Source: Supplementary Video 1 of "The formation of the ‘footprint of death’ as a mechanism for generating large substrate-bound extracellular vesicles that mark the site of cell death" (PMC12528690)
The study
The authors trigger apoptosis in adherent cells in culture and use live 3D microscopy to follow what happens to the cells and to the surface on which they were growing.

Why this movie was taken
It is part of the basic description of apoptosis in one adherent cell type. Human A431 squamous epithelial cells on a chamber slide were treated with a BH3-mimetic cocktail (2.5 µM ABT-737 and 0.5 µM S63845), which blocks pro-survival Bcl-2 family proteins and so induces intrinsic apoptosis. Red: PKH26, cell membrane. Blue: Hoechst 33342, nuclei. Green: annexin A5-FITC, which marks phosphatidylserine exposed on the outside of the membrane. Red and green overlap looks yellow. Single panel; time-lapse confocal microscopy, each frame a maximum intensity projection of a Z-stack, so height is not shown. The printed clock runs from 00:00 to 03:00, read as hours:minutes; 10 frames, so about 20 min apart if evenly spaced. Whether 00:00 is exactly drug addition is not stated. No scale bar.

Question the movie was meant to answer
How do the shape of the cells and the location of the membrane and annexin A5 signals change over time after apoptosis is induced?

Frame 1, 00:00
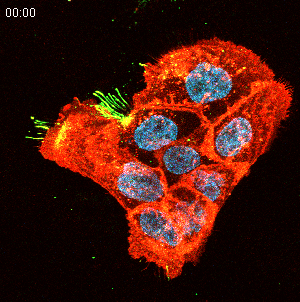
These A431 cells form a small epithelial island of about eight cells, held to one another by cell-cell junctions and to the slide by adhesions under their spread margins. In healthy cells, flippases keep phosphatidylserine on the inner leaflet, so annexin A5 has little to bind, and Bcl-2 family proteins restrain BAX and BAK. ABT-737 (against Bcl-2, Bcl-xL and Bcl-w) plus S63845 (against Mcl-1) removes that restraint. In other cells this permeabilises mitochondria and activates caspases, which drive lipid scrambling and actomyosin contraction. The movie asks how adherent cells shrink, and where membrane and phosphatidylserine end up.

For now the island looks largely pre-apoptotic. Its nuclei are large, with Hoechst spread through them rather than condensed; PKH26 outlines continuous cell borders and broad, spiky-edged lamellae, without obvious blebs. Most of the surface binds little annexin A5. The exception is local: thin, roughly parallel fibres beside the left-hand cell and in the notch next to it bind annexin strongly but carry little PKH26. They are probably retraction fibres, membrane still anchored where an edge withdrew. Whether their phosphatidylserine exposure is an early drug effect or predates treatment cannot be judged from one frame, especially as the time of drug addition is uncertain.

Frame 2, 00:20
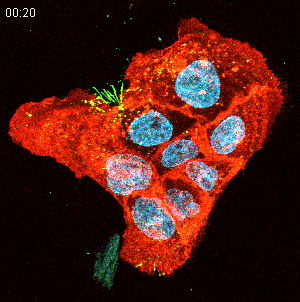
The island is still alive and motile: cells are spreading, the opposite of apoptotic contraction. The left-hand cell has pushed its lamella outward by more than half a nuclear length, well beyond the island's slight overall shift, and the upper cell has extended a new lobe. Arp2/3-driven actin assembly and new adhesions probably power this. Nuclei remain large and uncondensed, and no blebs are visible, so any BAX/BAK activation has not yet produced visible execution.

The left-hand cell has advanced across the ground its annexin-binding fibres occupied, leaving only a few spots there; the annexin band on its surface is also gone. In the notch, fibres persist but are fewer, with annexin puncta around them. Fibres may have been covered, broken or taken up; a projection cannot tell. This favours ordinary edge movement as their origin, rather than apoptotic shrinkage.

The dim patch beside the lowest cell carries Hoechst and annexin signal but little PKH26, and is probably drifting debris.

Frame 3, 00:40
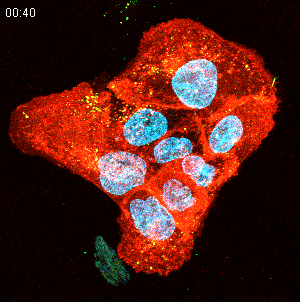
The island still shows no apoptotic execution after another 20 minutes: its cells keep remodelling their edges, without blebbing or general contraction. The upper cell has broadened its new lobe into a rounded lamella, advancing locally by more than half a nuclear length, while it and the left-hand cell have largely filled the notch between them. Nuclei remain large and uncondensed. One small nucleus now looks pinched into two lobes, perhaps by folding or overlap in the projection, since neither lobe is compact.

The annexin-binding fibres in the notch have gone, and puncta carrying both annexin and PKH26 lie nearby, on the left-hand cell and beside the neighbouring nucleus. The advancing cells may have gathered or endocytosed fibre membrane, though fibre breakage is equally possible. A short annexin-positive fibre has appeared at the right-hand margin, where the edge has withdrawn slightly. This fits retraction fibres exposing phosphatidylserine locally, well before any cell-wide scrambling. The debris patch has turned, confirming that it is loosely held.

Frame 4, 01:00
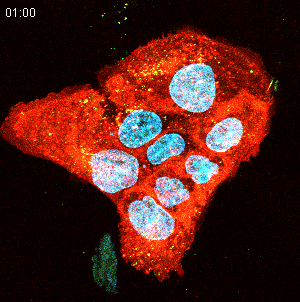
The island is still pre-execution, but its movement has shifted from spreading to redistribution. The upper cell's rounded lobe has collapsed and its top edge has drawn back further than its nucleus moved, while a thin, spiky-edged lamella now reaches over the notch. The left-hand cell has edged forward again, by roughly 15% of a nuclear length, and its nucleus and several central ones moved the same way, so it is probably pulling on its neighbours through intact junctions. Withdrawal in one place with protrusion in another fits ordinary motility better than apoptotic contraction.

The puncta carrying annexin and PKH26 where the notch fibres lay have thinned out further on the left-hand cell, and a few still form an arc around the nucleus nearest the notch. Puncta beside the left-hand cell's own nucleus have become about three times as abundant since 00:00, which would fit endocytosis and inward transport, though a projection cannot exclude surface clusters. Those beside the upper nucleus say little about fibre uptake, because similar puncta were there while the fibres were still intact. At the right-hand margin, annexin-positive fibres have increased as the edge withdrew further, again local phosphatidylserine exposure.

The pinched nucleus has become a single lobed outline without condensing, which argues against fragmentation.

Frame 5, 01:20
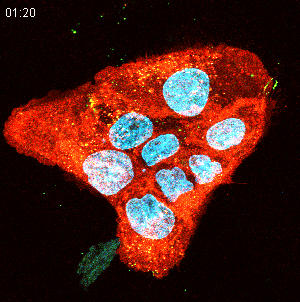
The upper cell is now withdrawing its free edge, while the island as a whole is not yet contracting and shows no apoptotic execution. That edge drew in by roughly 40% of a nuclear length, several times further than its nucleus moved in that direction. Elsewhere the margin barely moved, apart from a slight retreat of the left-hand tip. Nuclei on the left-hand and right-hand sides moved apart, by up to a quarter of a nuclear length, so the sheet is probably stretched between its two sides rather than pulled inward. Actomyosin tension, adhesion release or both could explain the upper withdrawal. Early drug-induced contraction is possible, but nuclei have not shrunk or condensed, and there are no blebs or cell-wide annexin binding.

The upper and left-hand cells have closed the outer notch, leaving a small membrane-poor gap beside the nearest nucleus, so contact between them is still growing. Annexin-positive puncta collect at this seam.

Not every withdrawing edge exposes phosphatidylserine: faint new fibres beyond the upper margin carry PKH26 but little annexin, whereas the older right-hand fibres still bind it. Exposure may therefore develop as fibres age. Two lower nuclei are more indented, probably from mechanical deformation rather than fragmentation.

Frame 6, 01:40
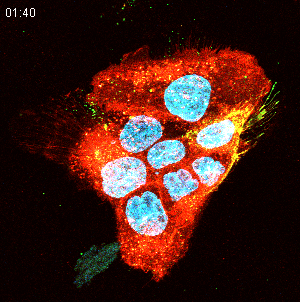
The island has probably begun apoptotic execution, one cell at a time. The right-hand cell is furthest along: annexin now binds along its margin and around its nucleus, so scrambling has probably spread beyond the fibres to the cell body. Its edge has withdrawn by over half a nuclear length, leaving a fan of annexin-positive retraction fibres.

The left-hand cell has withdrawn its lamella by more than a nuclear length, leaving anchored PKH26-positive strands across its former footprint. Its nucleus sprang back toward the centre by about a third of a nuclear length, as the right-hand nucleus did less far from the other side, so the sheet is now pulling inward. Actomyosin contraction that outpaces adhesion release would do this. Apart from scattered puncta, neither the left-hand body nor its strands bind much annexin, so here shrinkage precedes phosphatidylserine exposure. Both fans formed within the same 20 minutes, so the parent cell's state may matter as well as fibre age.

The right-hand, left-hand and lowest nuclei have each lost about 14% of their outline, which fits early condensation or rounding. Their brightness adds nothing, because Hoechst signal has risen in every nucleus since 00:00, probably through dye loading. Annexin puncta from the seam now lie on the vacated ground, so at least these were probably not endocytosed. No clear blebs are visible, and the upper and lowest cells remain spread.

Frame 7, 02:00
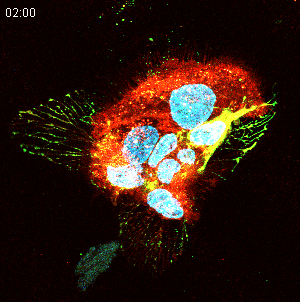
Apoptotic contraction has now spread through most of the island, whose cell-covered area has fallen by more than a third in 20 minutes. The lowest cell has withdrawn its margin by more than a nuclear length, leaving a fan of anchored PKH26-positive strands dotted with annexin. The right-hand cell has shrunk to an angular, strongly annexin-positive body with tapering arms, suggesting that some adhesions resist the pull. Caspase-cleaved ROCK1 drives such contraction in mouse fibroblasts [PMC8087448] and probably does here. The left-hand and lower nuclei have lost roughly 40–60% of their outlines, consistent with condensation, although tilting during rounding could also reduce them; their Hoechst signal is too close to display saturation to show whether chromatin has become denser. None has clearly fragmented. The upper cell is retracting too, but its nucleus remains large.

The left-hand strands, nearly annexin-free when laid down, now bind it clearly, while their parent cell's body gains only patchy signal. Fibre age or isolation therefore matters too. Isolated fibres may lose ATP-dependent flippase activity or scramble locally; rupture could also let annexin reach the inner leaflet. The fibres' outer ends have stayed in place, so contraction leaves phosphatidylserine-exposing membrane across the former footprints.

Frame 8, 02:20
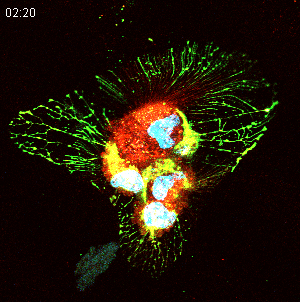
Apoptotic contraction has now taken the upper cell, the last one broadly spread. Within 20 minutes its top margin has withdrawn by nearly one nuclear length and its right-hand side by more, leaving anchored fibres across almost the whole footprint. Actomyosin contraction probably pulled the body in faster than its adhesions let go.

Annexin binds strongly along the outer parts of these fibres, while the parts near the body carry PKH26 but little annexin, and the body itself remains largely negative. Distal membrane was exposed first, so this supports fibre age or isolation: lipid exchange or flippase activity from the body may still protect the near ends. Scrambling that starts at the tips is also possible.

The right-hand cell has lost its broad outer arms and lies as an annexin-positive crescent against the upper cell. The left-hand cell's body now binds annexin strongly along its outer side, well after it contracted, and patches mark the lower cells too. The upper nucleus has lost about half its outline and become lobed, so condensation or early fragmentation is plausible. The large nucleus nearest the former notch is no longer distinguishable and the right-hand one has faded to specks; rounding has probably lifted them out of the imaged depth or stacked them under others, so missing nuclei need not mean destroyed nuclei.

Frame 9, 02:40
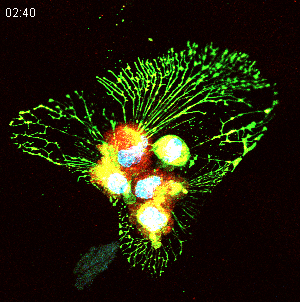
The upper cell has collapsed into a compact body that has shifted toward the left-hand side of the island, drawing its fibres into a fan that converges on it. The outer ends have barely moved, so adhesions still hold while contraction probably stretches the membrane between them. Annexin now marks these fibres almost to the body, covering about three times as much of the vacated ground as at 02:20, and patches of the body too, though much of it remains annexin-poor. Phosphatidylserine exposure has thus spread inward along fibres that still appear connected, so complete isolation is not required; whether lipid scrambling spreads from the tips or simply reaches the body last is unresolved.

The right-hand cell has rounded up, strongly annexin-positive, and separated from the upper cell except for a fine tether. Most of its outer tethers no longer reach it, so rupture or release probably let cortical tension round it. Its nucleus, barely visible at 02:20, is bright again, so it had left the imaged depth rather than dispersed. On the left the fibres form fewer, slightly thicker and more branched pieces of similar total length, suggesting that neighbours merge; fibres below and on the right bind more annexin than before. The lowest cell bears a small annexin-positive bulge, possibly a bleb. Nuclei look compact but not clearly fragmented.

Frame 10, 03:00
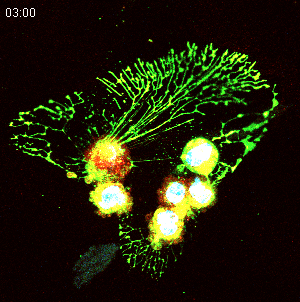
The island has come apart into rounded, phosphatidylserine-exposing cells, while the membrane they left behind stays on the slide. The upper and left-hand cells have separated from the right-hand and lower cells, opening a gap more than a nuclear length wide that one thin annexin-positive tether still bridges. Cell-cell junctions have probably failed under tension; in other epithelia, caspases cleave junction proteins.

Annexin now covers most cell bodies, but part of the upper cell remains annexin-poor. Its nucleus has dwindled to faint specks, perhaps because rounding lifted it out of the imaged depth, as happened temporarily to the right-hand nucleus at 02:20. Other nuclei are compact; the lowest is pinched into two lobes, which could be early fragmentation or two overlapping nuclei, since fewer nuclei are visible than the eight at the start. Scalloped margins on the left-hand and lowest cells suggest blebbing.

The upper cell's fibres have swung with it and merged into fewer branched bundles, while their outer tips remain anchored. Many left-hand fibres have broken near the bodies, and those along the right-hand margin have thickened into patches. Annexin-positive membrane therefore still traces much of the former spread outline, even where its connection to a cell is lost.

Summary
A431 cells stay spread because adhesions and junctions resist cortical tension, while flippases keep phosphatidylserine inside. Blocking Bcl-2 proteins should release BAX/BAK and activate caspases; the movie shows only the later consequences. Until 01:20 the island remained motile, with uncondensed nuclei and annexin confined mainly to puncta and a few retraction fibres. Around 01:40 the right-hand cell began exposing phosphatidylserine on its body and the left-hand cell withdrew its lamella. The lowest cell contracted strongly by 02:00 and the upper cell by 02:20, probably through actomyosin tension. Their outer adhesions held, so the withdrawing bodies drew out fans of fibres whose tips stayed in place. Annexin binding strengthened on these fibres and, in the upper cell, spread inward. By 03:00 the island had split into rounded, mostly annexin-positive cells with compact nuclei but no clear nuclear fragmentation (one nucleus was two-lobed), suspected blebs on some, and a phosphatidylserine-exposing membrane network that largely traces the 01:20 outline. In a companion lattice light-sheet movie from this study, similar annexin-positive fibres break into beads and round up; here most are still elongated at 03:00.

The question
The cells change from a spread, joined sheet (00:00–01:20) through contraction (01:40–02:20) to separate rounded bodies (03:00). PKH26 first marks continuous cell surfaces and borders, then concentrates in shrinking bodies and newly drawn fibres. Annexin moves from scarce local sites to fibres across the vacated footprint, then to most bodies; the right-hand cell exposes its body earlier. The movie answers this clearly in plan view for one island; 01:40, 02:20 and 03:00 are decisive. It only partly resolves three-dimensional shape, because these are projections, and nuclei that fade at 02:20 and 03:00 suggest that rounded cells partly leave the imaged depth. Hoechst rises in every nucleus from the start and then nears display saturation, so condensation rests on shrinking outlines alone. Without an untreated or caspase-inhibited control, it cannot attribute every change to apoptosis.

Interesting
1. On the upper cell, distal fibres bind annexin before its body (02:20–03:00). Isolation, lost flippase activity, local scrambling or rupture could explain this. The order is fairly certain, the cause is not. Photobleaching along fibres, an impermeant dye and scramblase (Xkr8) knockout would help separate these.

2. The upper and left-hand cells contract before most of their bodies bind annexin, whereas the right-hand cell exposes its body early. Contraction and scrambling may have separate thresholds. Confidence is moderate, since the projection hides the cells' undersides. Combine a caspase reporter with annexin imaging, with and without ROCK inhibition.

3. The upper cell's withdrawal between 00:40 and 01:20 leaves little lasting membrane: by 03:00 annexin covers only about 1–6% of that ground, against about 18% of the narrow strip vacated from 01:20 to 01:40 and 34–37% of that vacated later. Healthy edges may release adhesions, while apoptotic contraction may outpace release. This is tentative, from one cell. Image tagged integrin or paxillin while slowing contraction or weakening adhesion, and measure the membrane left behind.

